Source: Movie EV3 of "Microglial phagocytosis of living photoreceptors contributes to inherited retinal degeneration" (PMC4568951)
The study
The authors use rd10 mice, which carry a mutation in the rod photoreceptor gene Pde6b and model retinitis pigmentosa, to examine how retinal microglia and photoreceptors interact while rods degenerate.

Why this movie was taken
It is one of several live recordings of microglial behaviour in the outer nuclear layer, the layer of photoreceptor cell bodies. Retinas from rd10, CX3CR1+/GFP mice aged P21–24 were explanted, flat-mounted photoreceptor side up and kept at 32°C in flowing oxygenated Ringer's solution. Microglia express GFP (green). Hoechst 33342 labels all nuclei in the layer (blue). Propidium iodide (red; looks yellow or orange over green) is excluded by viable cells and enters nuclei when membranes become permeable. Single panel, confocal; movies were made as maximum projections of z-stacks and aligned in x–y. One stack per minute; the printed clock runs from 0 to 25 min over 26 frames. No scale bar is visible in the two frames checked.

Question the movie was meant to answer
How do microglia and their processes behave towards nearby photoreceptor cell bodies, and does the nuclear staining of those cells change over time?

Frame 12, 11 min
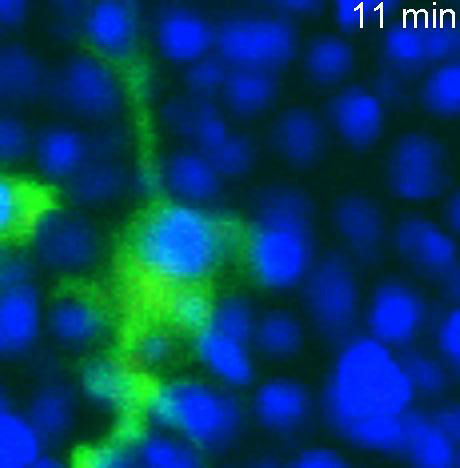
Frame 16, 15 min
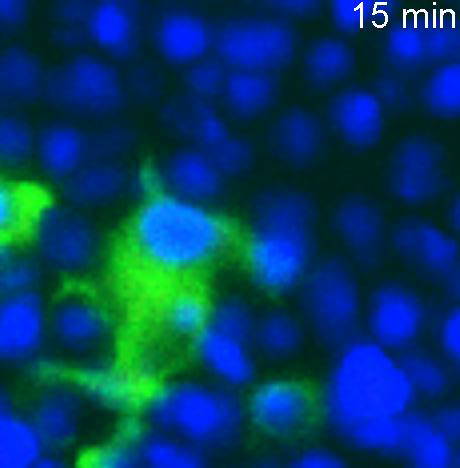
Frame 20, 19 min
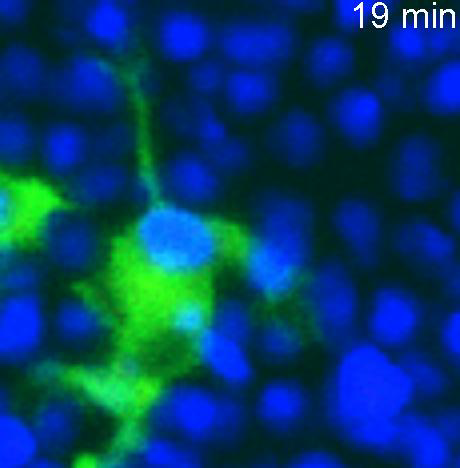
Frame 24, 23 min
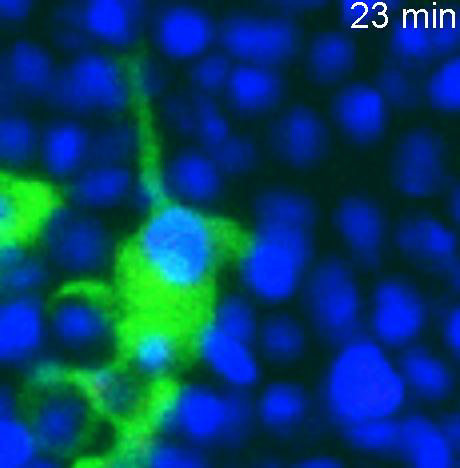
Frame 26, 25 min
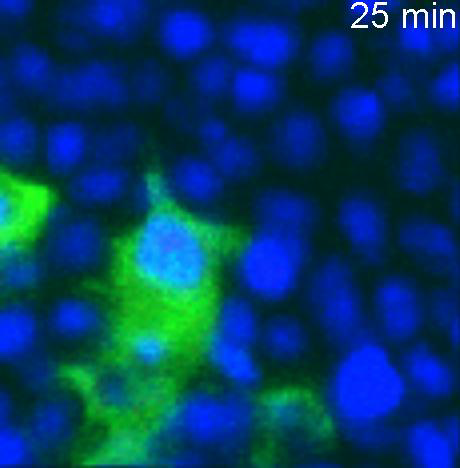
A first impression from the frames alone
GFP overlap spreads across the held nucleus just before a weak propidium spot appears in it. Seen: for most of 12-21 min the nucleus looks uniformly Hoechst-dominated with a fairly sharp edge. At 22-23 min a brighter Hoechst-plus-GFP crescent covers its side facing the soma centre. At 24 min the overlap is broader, and a weak propidium spot is seen at 24-25 min in a part with less GFP. The outline also becomes less oval and more pointed by 25 min. Inference: the compartment boundary and the nuclear barrier may be failing in sequence, with cytosolic GFP getting in or closing over the nucleus first. If real, the lag from arrival to first propidium is about 13 min. Tilting of the nucleus under cytoplasm, or a depth shift at the end, could produce the same order.

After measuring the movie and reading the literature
Swallowed rod nucleus faintly takes up death dye
In one microglial cell, a swallowed rod nucleus shows a weak spot of a dead-cell dye in the last three frames, but the green crescent on it does not show that the compartment leaked, because single depth slices are missing.

The two tests that would decide this, single z-slices and a phagosome-membrane marker, cannot be run on these files. Everything below is one nucleus in one movie.

A microglial cell engulfs a rod and holds its nucleus in the soma from about 11 min on the printed clock. The first reader saw GFP spread over it before a weak propidium (PI) spot, and proposed that the compartment and then the nuclear barrier failed.

The spot is there. Red beyond that predicted from GFP stays within cytoplasmic scatter to frame 23, then reaches 24, 38 and 40 in frames 24-26, and red becomes negatively correlated with green inside the nucleus. GFP bleed-through is excluded; PI entry is inferred.

The GFP-first reading is not supported. There are three crescent episodes, and two, at 11 and 19 min, recede with no red spot. Crescent strength follows how far the nucleus has moved toward the bright soma (rho 0.77), as projection overlap predicts. Average red in the nucleus also creeps up before the last crescent, so even the order is not clean. Evidence against my reading: the last crescent covers two to five times more of the nucleus, GFP rises on the far side as well, and between frames 20 and 21 the crescent fades without a change in position. The thresholded outline keeps its area, eccentricity and solidity, but Hoechst is partly saturated and frame 26 looks slightly more angular by eye.

The PI reading is itself uncertain. Of 29 nuclei clear of microglia, one, earlier touched by this cell, gains faint red in the same frames (0.6, 3.9, 8.2). Brightness across the field changes fastest then, although x-y drift is negligible. I give weak PI entry about 55%, a depth change about 35%, GFP-first rupture 5%, bleed or noise 5%.

None of five other movies shows the sequence, but this is a weak negative: four are testable, three were sampled by eye, and only EV2 gave a usable trace, from a nucleus that may be the microglia's own.

The source paper already says that PI-negative rods held in phagosomes develop PI staining and then fade. Fig 5C comes from this movie; its arrow marks an earlier PI body, and this nucleus is not commented on. Legends and review file add nothing on GFP entry. By eye the figure clock runs 1.7-2 times faster than the movie clock, so the 13 min lag is unreliable. The nearest other opened paper, PMC4958518, uses the same assay. What is left is a faint possible example of a described event.

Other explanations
1. Depth or tissue change at the end brings another PI signal into the stack (about 35%). For: simultaneous red in two separate nuclei, falling field correlation, black borders in the 50' panel of Fig 5C. Against: x-y stable, red stays inside the outline, 28 other nuclei do not redden. Test needed: z-slices; not available.
2. Sequential failure, GFP entering first and then PI (about 5%). For: order crescent then spot, wide late overlap, far-side GFP rise. Against: 2 earlier crescents without red, position dependence, whole-nucleus red excess creeping up before the last crescent, no rupture marker. Test needed: z-slices, membrane or galectin reporter; not available.
3. Bleed-through or compression noise (about 5%). For: weak signal. Against: negative red-green correlation, saturated Hoechst nuclei elsewhere stay dark in red.
4. PI entry in both touched nuclei from shared injury or light damage: inside the 55% for PI entry; untested.

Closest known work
Nearest: PMC4568951 (source; opened passages and Fig 5): PI gain in a retained rod nucleus, then fading. Left as new: only that this particular nucleus may show a faint onset, and the clock mismatch; not a new biological result. PMC4958518 (opened passages): same rd10 explant assay with PI and Hoechst in CX3CR1-deficient microglia; no GFP-before-PI claim in passages read. PMC4553390 (opened passages): zebrafish microglia engulf ablated neurons; AnnexinV, no PI sequence in passages read. PMC7822940 (opened passages): vacuole acidification before inner-cell death in tumour cells; pH, not permeability. PMC9205596 and PMC6613820 (abstracts only): phagoptosis in fly gonads through lysosomal machinery; no host cytosol entry in the abstracts.

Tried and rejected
GFP bleed as cause of the spot: rejected. Lateral drift: at most 0.15 px per frame. Repeated frames: none in frames 17-26, differences 3.7-7.1. Nuclear shape change: not found in the thresholded outline, limited by saturation. EV2: the soma nucleus rises in red from 48 to 150 in frames 9-40 with GFP 155 to 147, but it is in the soma before the tracked cell arrives, so may be the microglia's own nucleus; not a repeat or a clean counterexample. EV1: my segmentation merged nuclei and its centroid jumped, so its GFP ratios are not used as evidence; by eye a PI body fades. EV4, EV5, EV6 viewed only.

